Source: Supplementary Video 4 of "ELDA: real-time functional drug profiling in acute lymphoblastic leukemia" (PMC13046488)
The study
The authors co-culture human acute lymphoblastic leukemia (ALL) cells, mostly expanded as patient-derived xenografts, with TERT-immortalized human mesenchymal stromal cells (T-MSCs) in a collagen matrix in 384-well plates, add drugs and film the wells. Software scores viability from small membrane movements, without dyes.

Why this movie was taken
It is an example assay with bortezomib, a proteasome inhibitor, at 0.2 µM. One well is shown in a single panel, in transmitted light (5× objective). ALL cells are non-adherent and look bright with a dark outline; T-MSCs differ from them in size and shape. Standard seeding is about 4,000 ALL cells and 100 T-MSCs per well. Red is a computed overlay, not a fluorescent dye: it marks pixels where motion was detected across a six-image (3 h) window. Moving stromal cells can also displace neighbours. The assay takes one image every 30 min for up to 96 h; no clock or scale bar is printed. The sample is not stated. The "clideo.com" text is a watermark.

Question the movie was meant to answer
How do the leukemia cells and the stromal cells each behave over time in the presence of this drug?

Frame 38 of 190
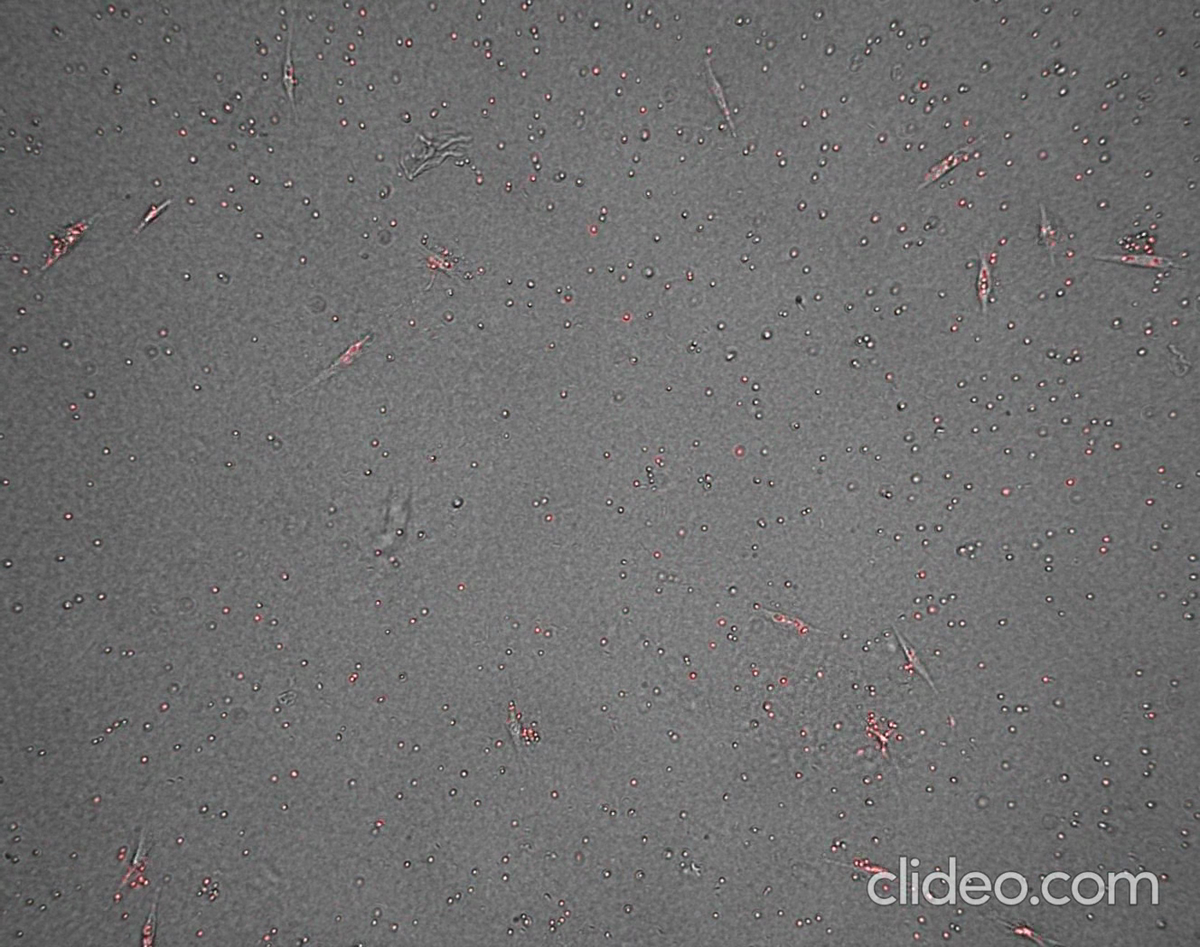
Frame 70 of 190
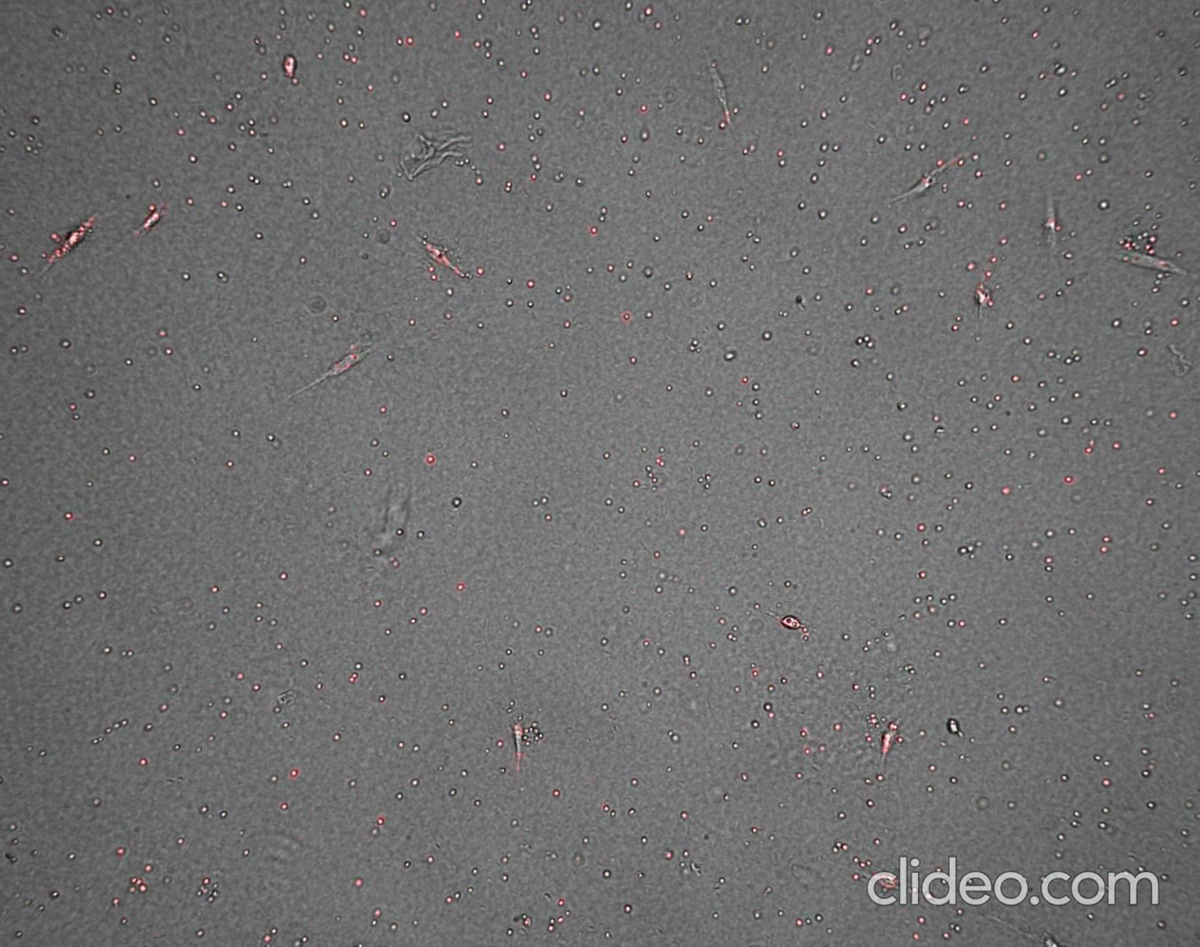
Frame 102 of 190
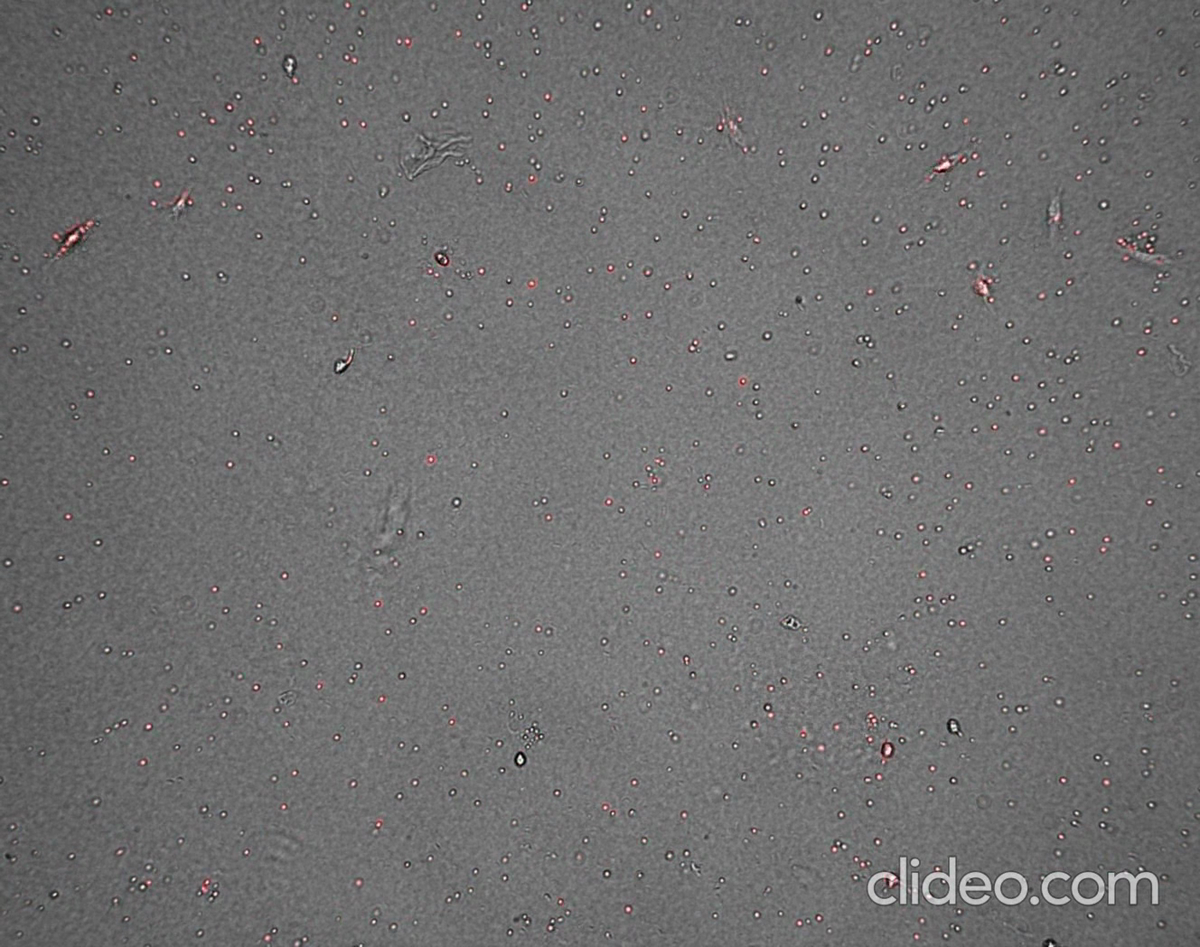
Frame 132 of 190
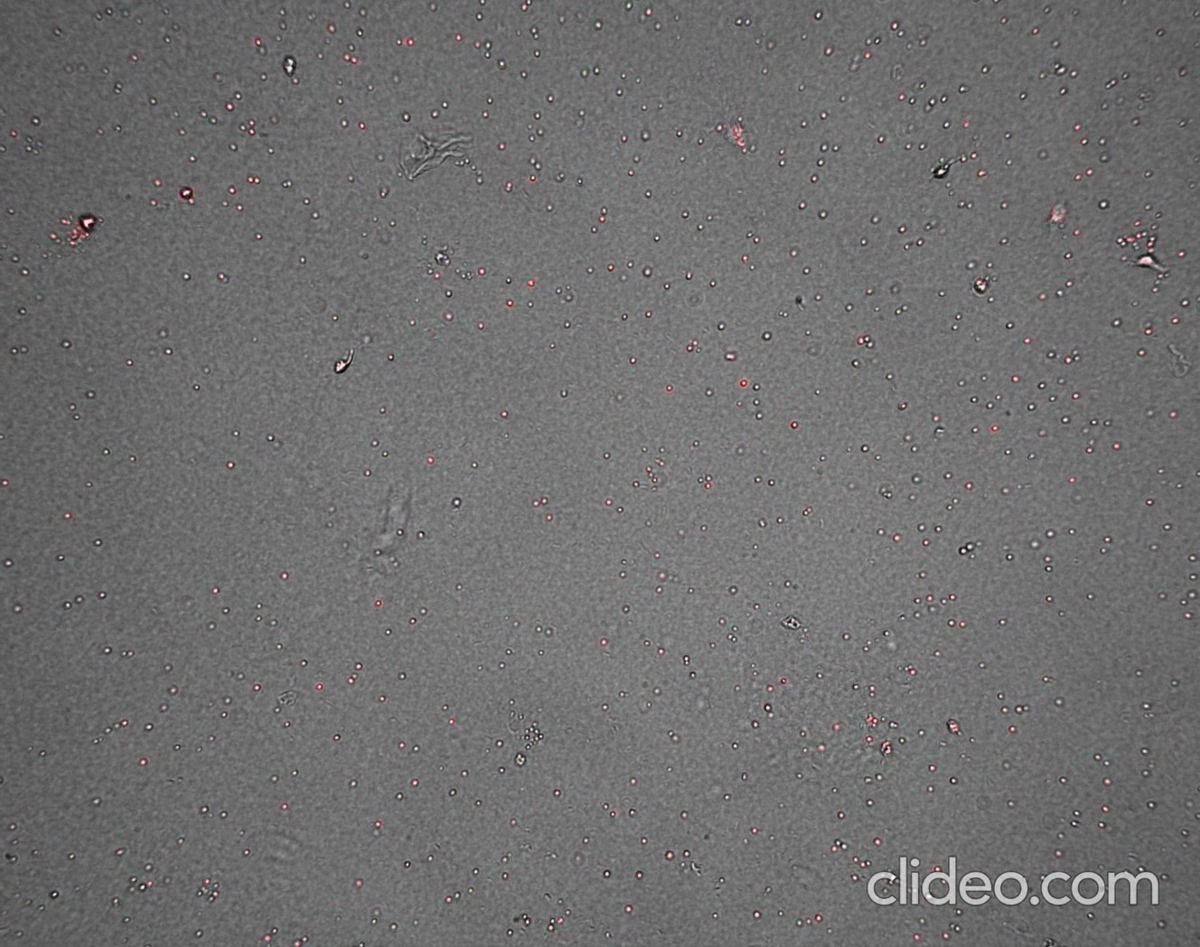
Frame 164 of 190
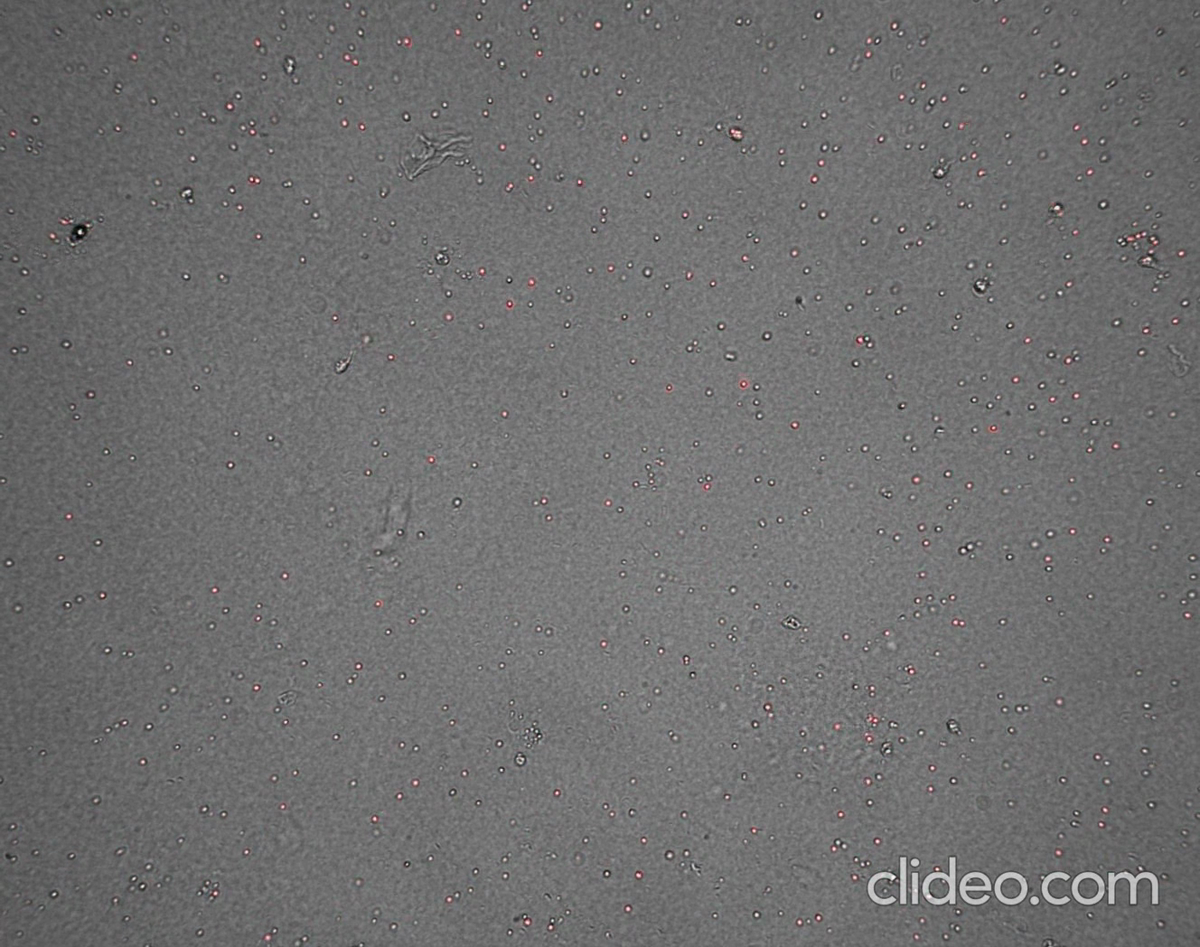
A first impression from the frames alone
Some blasts silent for a day or more regain motion signal late, at roughly the same time. The frames show these bodies unmarked in most sheets from about frame 38 to about frame 103. Rings then appear between about frames 109 and 125. One member of the touching group and the isolated blast stay marked through many later frames, while the two-lobed body loses its ring again by about frame 157. Other unmarked bodies nearby do not change. No stromal cell is close enough to pull them. A lasting return of signal is not expected if silence means irreversible death. Inference: either a few blasts were dormant and resumed cortical activity, or dead blasts entered a late stage such as swelling, leakage or loosening in the gel. The onset overlaps the main wave of T-MSC collapse, so factors released from dying stroma or falling drug activity are possible but untested links.

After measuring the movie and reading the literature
Some silent leukemia cells weakly jiggle again
In a bortezomib-treated well, 67 of 672 tracked round bodies, mostly leukemia cells, went at least a day without motion signal and then moved weakly again, at scattered times and mostly far from stromal cells; whether they are dead cells loosening in the gel or living cells cannot be settled without a death dye.

No death dye, fixed-cell control or washout exists here, so whether these cells are dead cannot be shown. What can be shown is how they move.

Most leukemia cells stop moving early, within about 15 hours at one image per half hour. The first reader saw three bodies fall silent and be marked again. All three do so, and the raw green channel shows a real change at each. They are not rare: 67 of 672 tracked bodies return after at least a day of silence. But the returns are not simultaneous. Onsets spread from frame 51 to 171, and frames 109-125 hold 16 against 12.4 expected (p = 0.40). Nor are they explained by stroma pulling: 1 of 62 had a large moving object within 30 pixels at onset. Returns also occur in the three other movies, though there the motion differs, and in Video 1 stroma is near half of them.

The returned motion is weak. In 28 of 28 cells that were clearly live at the start, it is far below that cell's own early motion. In many bodies it builds up before the overlay marks them (33 of 62, against 78 of 314 silent bodies), and in 38 of 62 it stays bounded, like something jiggling in place. That favours dead blasts slowly loosening in the collagen, which I put at about 55%.

The evidence is mixed. Twenty-nine of 62 show no build-up. Two of the three named bodies are not bounded, and within the same cells boundedness does not differ significantly from the live state (p = 0.11). Video 2 goes the other way. Returners look brighter and darker-rimmed than silent bodies beforehand, which fits either better-preserved cells or easier detection. In Video 3 the bright core and dark rim also change at onset, so late lysis is not excluded. Weak living cells remain at about 15-20%. What would loosen the bodies is untested.

The source paper already knows the wider problem. Supplementary Figure 1 shows motion-based viability falling and rising again in some omacetaxine wells and attributes falsely good viability in one sample to stroma displacing dead leukemia cells; the text warns of the same and admits that quiescence may be missed. What I did not find there, or in the papers opened, is single blasts followed from a day of silence back to weak motion away from stroma. It is mainly a caution for motion-based scoring. Fixed blasts in the same gel, a leak dye and a washout would decide.

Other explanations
1. Dormant or stressed living blasts regaining weak activity: about 20%. For: 45 of 61 were marked early; returners look better preserved than silent bodies; same-cell boundedness test not significant. Against: 28 of 28 stay far below their own live motion. Needs a leak dye and washout.
2. Late lysis or secondary necrosis changing the optics: about 15%. For: peak brightness falls slightly (p = 0.024). Against in this movie: core and ring do not change relative to silent bodies (p = 0.52 and 0.50). In Video 3 they do (p = 0.001 and 0.03), so it is not excluded there.
3. Focus, compression or threshold artefact: about 6%. For: brighter bodies cross a threshold more easily; the sharpness step near 176 may explain late blips. Against: green-channel motion rises about threefold while silent bodies are flat.
4. T-MSC pulling, or factors or gel change from their collapse: about 4% as the general cause here. Against: 1 of 62 near a large moving object; median distance 135 px against 130 px for silent bodies, p = 0.61; no time cluster; returns also occur in Video 3, where many T-MSCs stay spread. Diffusible factors and gel-wide tension are not tested. In Video 1 pulling is plausible (15 of 29).
5. Falling drug activity: not testable; no synchrony.

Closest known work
Nearest: PMC13046488 (source; passages, all figures and supplement text opened). Same: movement of dead ALL cells can be scored as viability, and whole-well signal can rise late (Supplementary Fig 1). Differs: it blames passing stroma; here 61 of 62 returners have no large moving object within 30 px at onset, and single bodies are followed. That is what is left as new.
PMC6994697 (passages opened): frame-difference Cell Dynamic Score; dead cells show no further significant change; apoptotic bodies end in secondary necrosis. Differs: no gel, no late return.
PMC7514293 (passages opened): vesicle motion in Jurkat cells is larger with ATP. Differs: intracellular, seconds.
PMC6170572 (passages opened): recovery from apoptosis after the stimulus is removed. Differs: no washout or recovered shape here.
PMC10918170 (passages opened): dynamic OCT for viability; no late return in the passages read.
PMC9628021 (abstract passage only): micromotion of leukemic myeloblasts; not about death.
The cited EMMA papers were not found in the searches and not read.

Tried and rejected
Brightening at onset was an error of my overlay correction (slope 0.56) and vanished on the untouched green channel. Live-like boundedness as proof of passive motion was narrowed: it fails in 2 of 3 named bodies, the same-cell pairing and Video 2. 'Swelling excluded' was narrowed because core and ring change in Video 3. Synchrony and stromal proximity rejected. A lower return rate after frame 150 was not pursued; depletion of susceptible bodies would explain it. 'unmarked1' in a check was mis-centred and dropped. In a check the 'touch' numbers belong to a neighbouring member and are not used. A check failed. Positions are fixed, so a few entries are T-MSC remnants, for example (952,726).

